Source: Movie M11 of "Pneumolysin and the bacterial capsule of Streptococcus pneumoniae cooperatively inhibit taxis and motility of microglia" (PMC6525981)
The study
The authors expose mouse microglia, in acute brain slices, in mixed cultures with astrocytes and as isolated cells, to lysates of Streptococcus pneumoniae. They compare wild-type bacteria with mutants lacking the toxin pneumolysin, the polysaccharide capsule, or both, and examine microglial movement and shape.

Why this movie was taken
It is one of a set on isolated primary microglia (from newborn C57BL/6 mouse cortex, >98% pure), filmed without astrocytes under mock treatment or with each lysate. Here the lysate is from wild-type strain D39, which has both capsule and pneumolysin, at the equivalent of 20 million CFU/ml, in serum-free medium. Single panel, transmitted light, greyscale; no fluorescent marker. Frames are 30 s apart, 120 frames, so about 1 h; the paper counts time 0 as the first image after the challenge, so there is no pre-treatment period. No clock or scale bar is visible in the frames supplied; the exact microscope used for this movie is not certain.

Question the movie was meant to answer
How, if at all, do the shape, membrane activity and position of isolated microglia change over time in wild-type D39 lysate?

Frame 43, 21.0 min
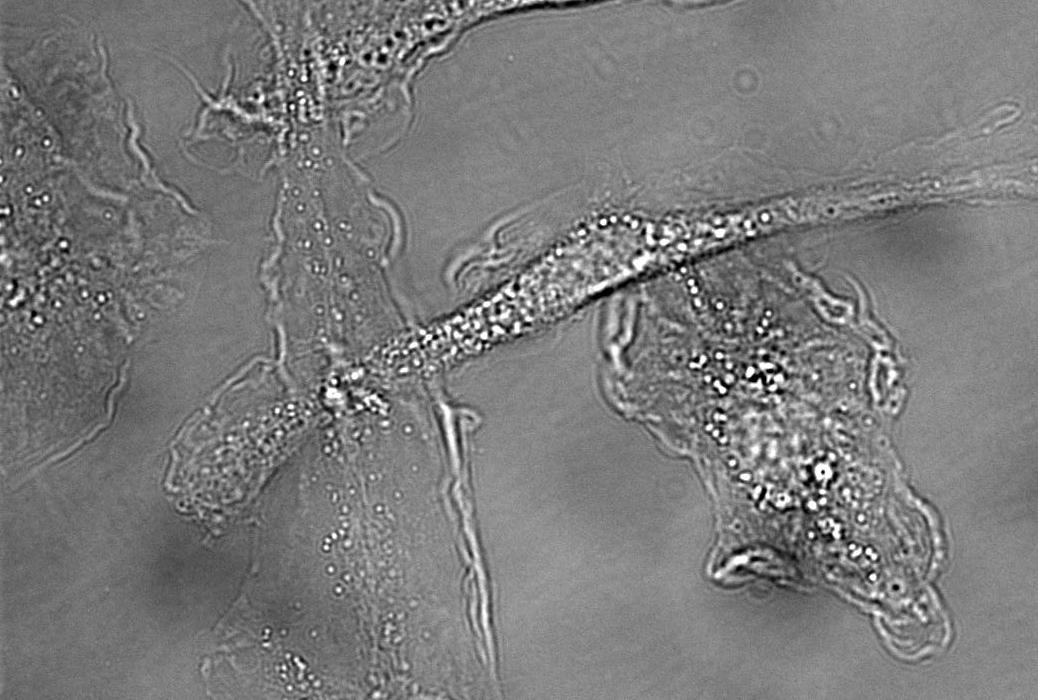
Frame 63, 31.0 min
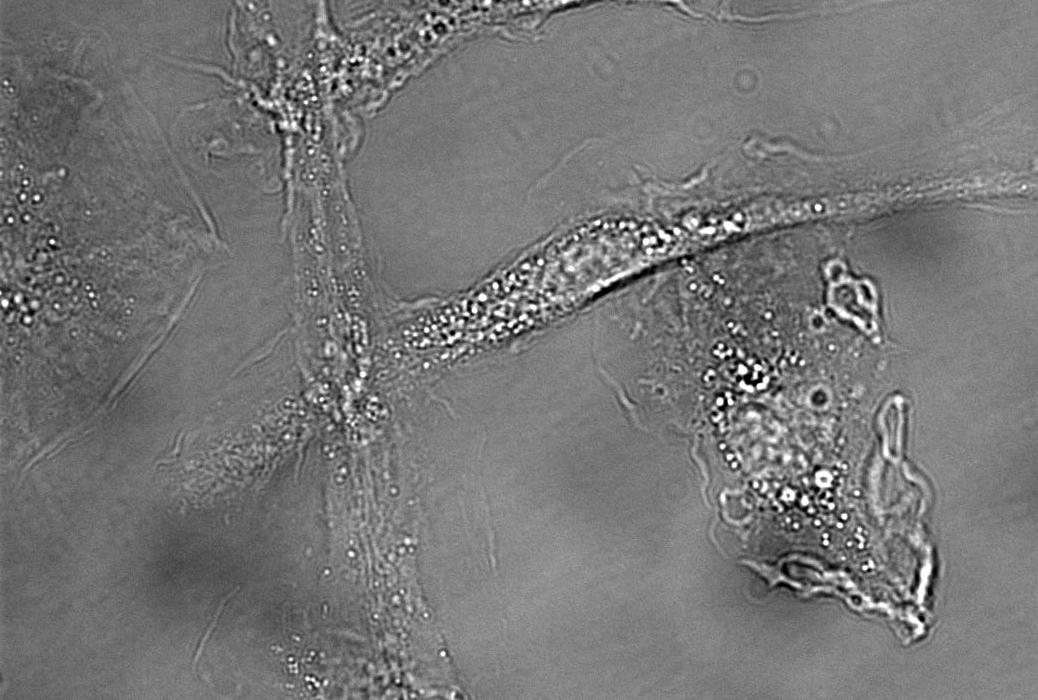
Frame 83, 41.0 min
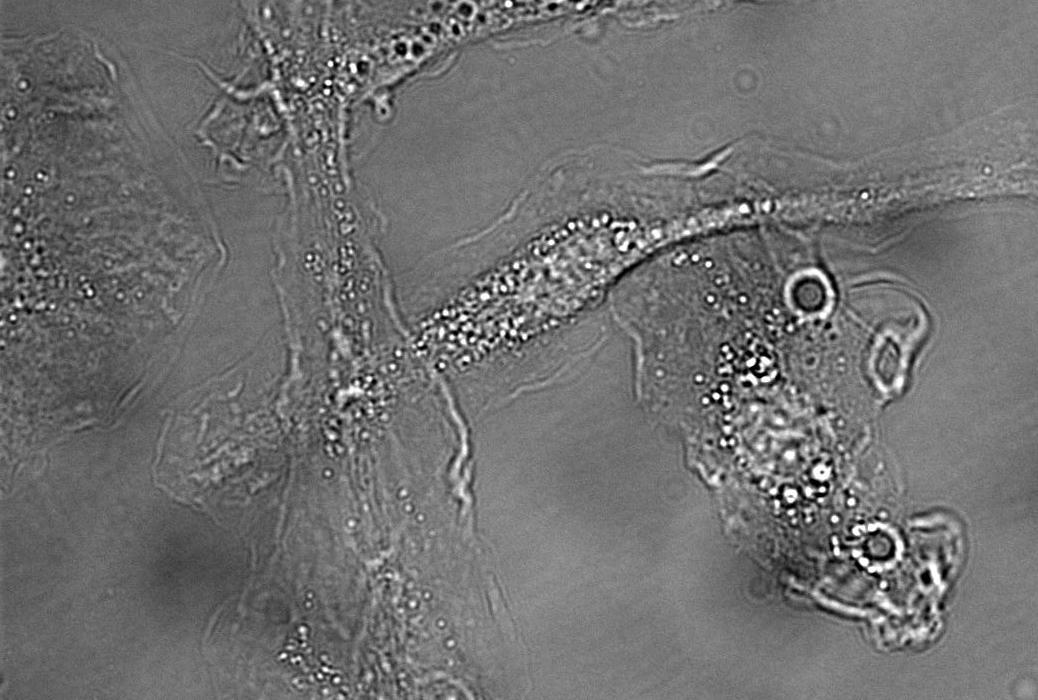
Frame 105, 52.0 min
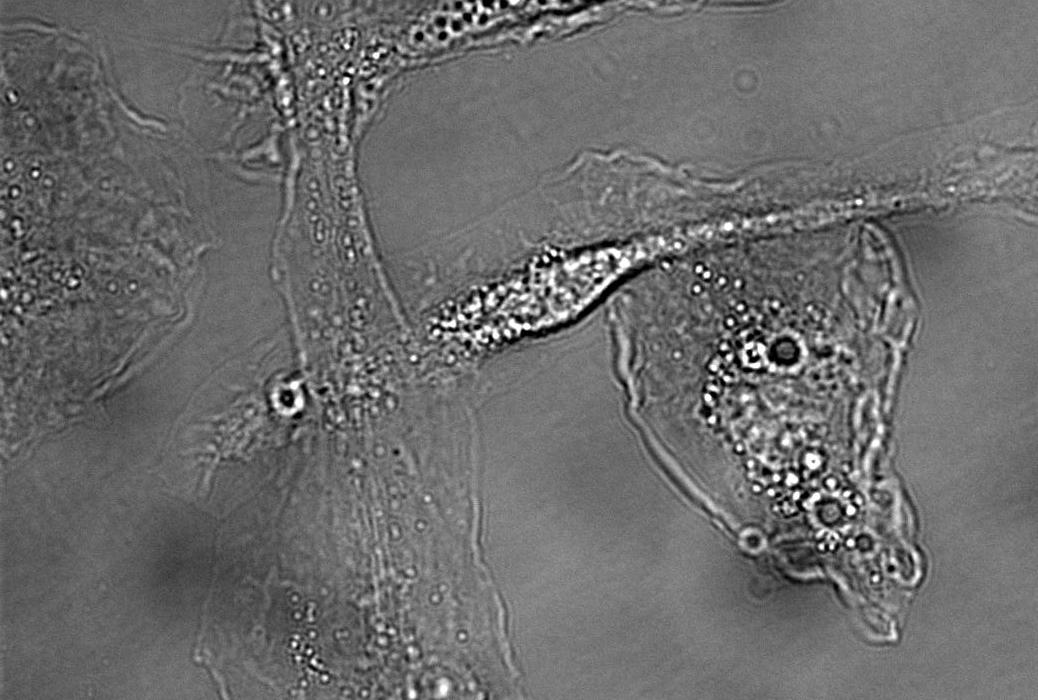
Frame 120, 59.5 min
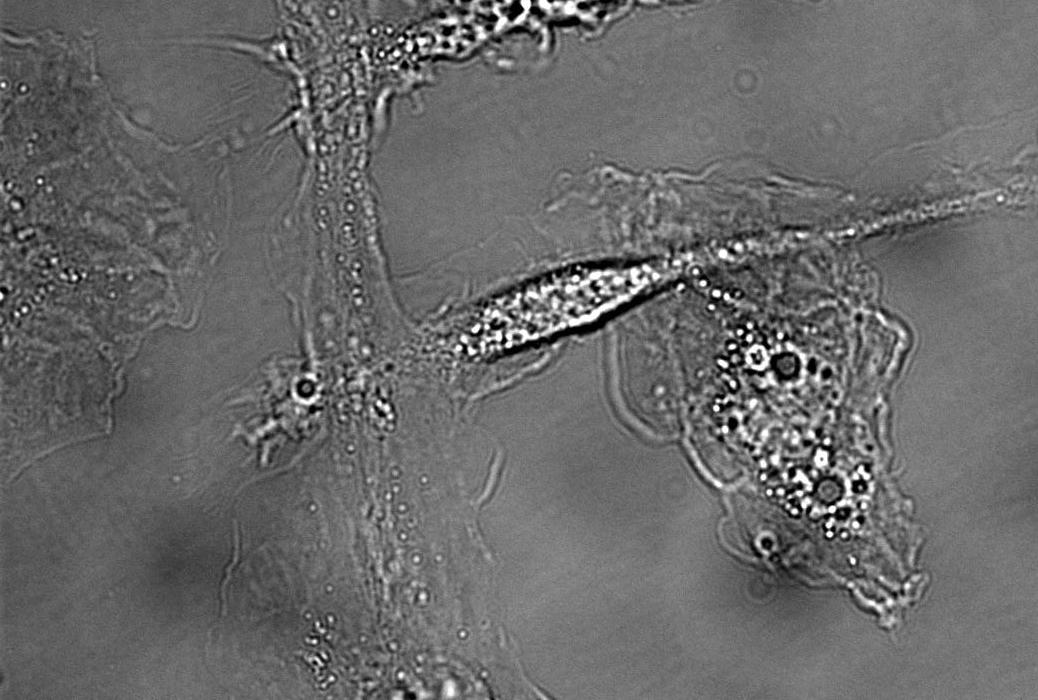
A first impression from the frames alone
A possible fixed hot spot where ruffles repeatedly close into small ringed vacuoles. Seen: small smooth rings appear at nearly the same place on the margin at about 31-32 min, 45.5 min and 51-52 min, each at the lower end of a long flank fold. The first moves in beside the nucleus by 34 min. The last goes from open loop (51 min) to smooth ring (52 min) to a darker-centred body separate from the fold (54 min), then shrinks and stays almost in place to 59.5 min. Known: macropinocytic cups can form where ruffles curve back on themselves. Inference: a persistent local feature, such as a tight corner, an adhesion or a polarity/PI3K patch, may make the fold's end close preferentially. The notes treat these as separate events.

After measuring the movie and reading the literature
Ruffles seal into vacuoles, not one spot
In one microglial cell bathed in pneumococcal lysate, two of the three reported ruffle curls closed into lasting ringed vacuoles, but eight of the eleven closures catalogued lay elsewhere on its edge, so the suspected fixed hot spot cannot be told from chance.

The tests that would decide a hot spot, a blind map of closures in margin-following coordinates across many cells with actin, PIP3, adhesion and fluid markers, could not be run. What could be run, in one cell, does not support it.

Strongly ruffling cells can fold a membrane sheet back on itself and seal it, enclosing medium. The first reader saw three such rings at one place on the concave flank of an amoeboid microglial cell in D39 lysate. Two of the three last. At 31 min a flank fold rounds into a ring that separates, moves inward about 40 pixels, darkens and shrinks. At 50-52 min the end of a basal fold becomes a ring that darkens, parts from the fold and stays nearly still. The event at 45.5 min is ring-like in one frame and then collapses. A fixed dirt ring and shading patch lie nearby but do not explain them.

The rest of the margin argues against a special place. Of 11 persistent closures catalogued by eye, 3 lie at the site, one of them a small body the first reader missed. One lies further up the same flank and seven on the opposite flank, four of these near the upper right corner. Random placement produces a group as tight as the three at the site in 89% of runs; the reader's own fold ends, at most 30 pixels apart, would arise by chance in 27-33%, more if brief loops count. Ruffling there is not raised.

This negative is weak. Events are few and not chosen blind, early frames were only sampled, and the same test also misses the visible upper right group. Folds do end at the flank-tip notch again and again, so a modest geometric bias remains possible.

Similar vacuoles are clear in 1 of 4 other isolated-microglia movies, the double mutant, and were not seen in sampled mock frames. Site recurrence was tested in none.

The paper describes inward ruffle waves; keyword reading found no vacuole passage, though Fig. 5e shows the rings unlabelled and Fig. 6 shows F-actin ruffles. In macrophages one ruffle area often makes several macropinosomes (PMC8355319); only the setting is left as new. That these rings are macropinosomes, and any cause, is inference.

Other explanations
1. Geometric preference: the flank-tip notch and other corners are where folds meet, so closure is commoner there. For: folds end at the notch in many frames; an upper right group also exists. Against: 3 of 11 closures at the site, no significant clustering. The deciding tests (many cells, blind catalogue, margin-following coordinates) could not be run. About 20%.
2. Persistent PI3K or adhesion patch special to this site. For: nothing direct. Against: ruffling there not raised, 8 of 11 closures elsewhere, event 2 fails. No marker, so untested. About 4%.
3. Dirt or optics. For: fixed dirt ring and shading adjacent. Against: cell rings move, shrink and change contrast independently. About 1%.
The refutation 'one fold curling without closing' holds for event 2 only.

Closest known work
PMC8355319 (opened), lattice light-sheet imaging of macrophages. Same: rings form when ruffles collide or curl; 'Frequently, a single ruffle area produced multiple macropinosomes'; LPS gives regional ruffling; with PI3K inhibited even spherical shapes collapse back, resembling frame 92 in form only. Differs: macrophages, fluorescent markers, no pneumococcal lysate, no fixed-site test. Left as new: only the setting (one microglial cell in D39 lysate).
Not opened, search abstracts only: PMC9630563, PMC4689489, PMC2966440, PMC4823870 (ruffle closure to macropinosomes; constitutive or stimulated uptake) and PMC5937589 (a bacterium inducing local ruffling and macropinocytosis in macrophages). My searches surfaced no paper on microglial macropinocytosis in pneumococcal lysate, which is weak evidence of absence.

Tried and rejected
Automatic annulus detector: 43,101 detections, mostly granules and texture, discarded; the catalogue is by eye, not blind, with measured ring fits for five events only. Ring score is not specific: random positions reach 48 at the 95th and 63 at the 99th percentile, so even event 1's early scores and event 3's overlap the upper tail; sequence and appearance decide. The mid-flank ring's fit drifted to granules after about frame 101 and was cut there. Whole-frame registration gave no usable drift estimate; positions are uncorrected image coordinates, not cell-centred, although the dirt ring stayed put. The outline is hand-drawn and fixed, and the null assumes uniform placement; some bodies lie up to 43 px inside the outline, so birth positions are approximate. No positive control for the scan.

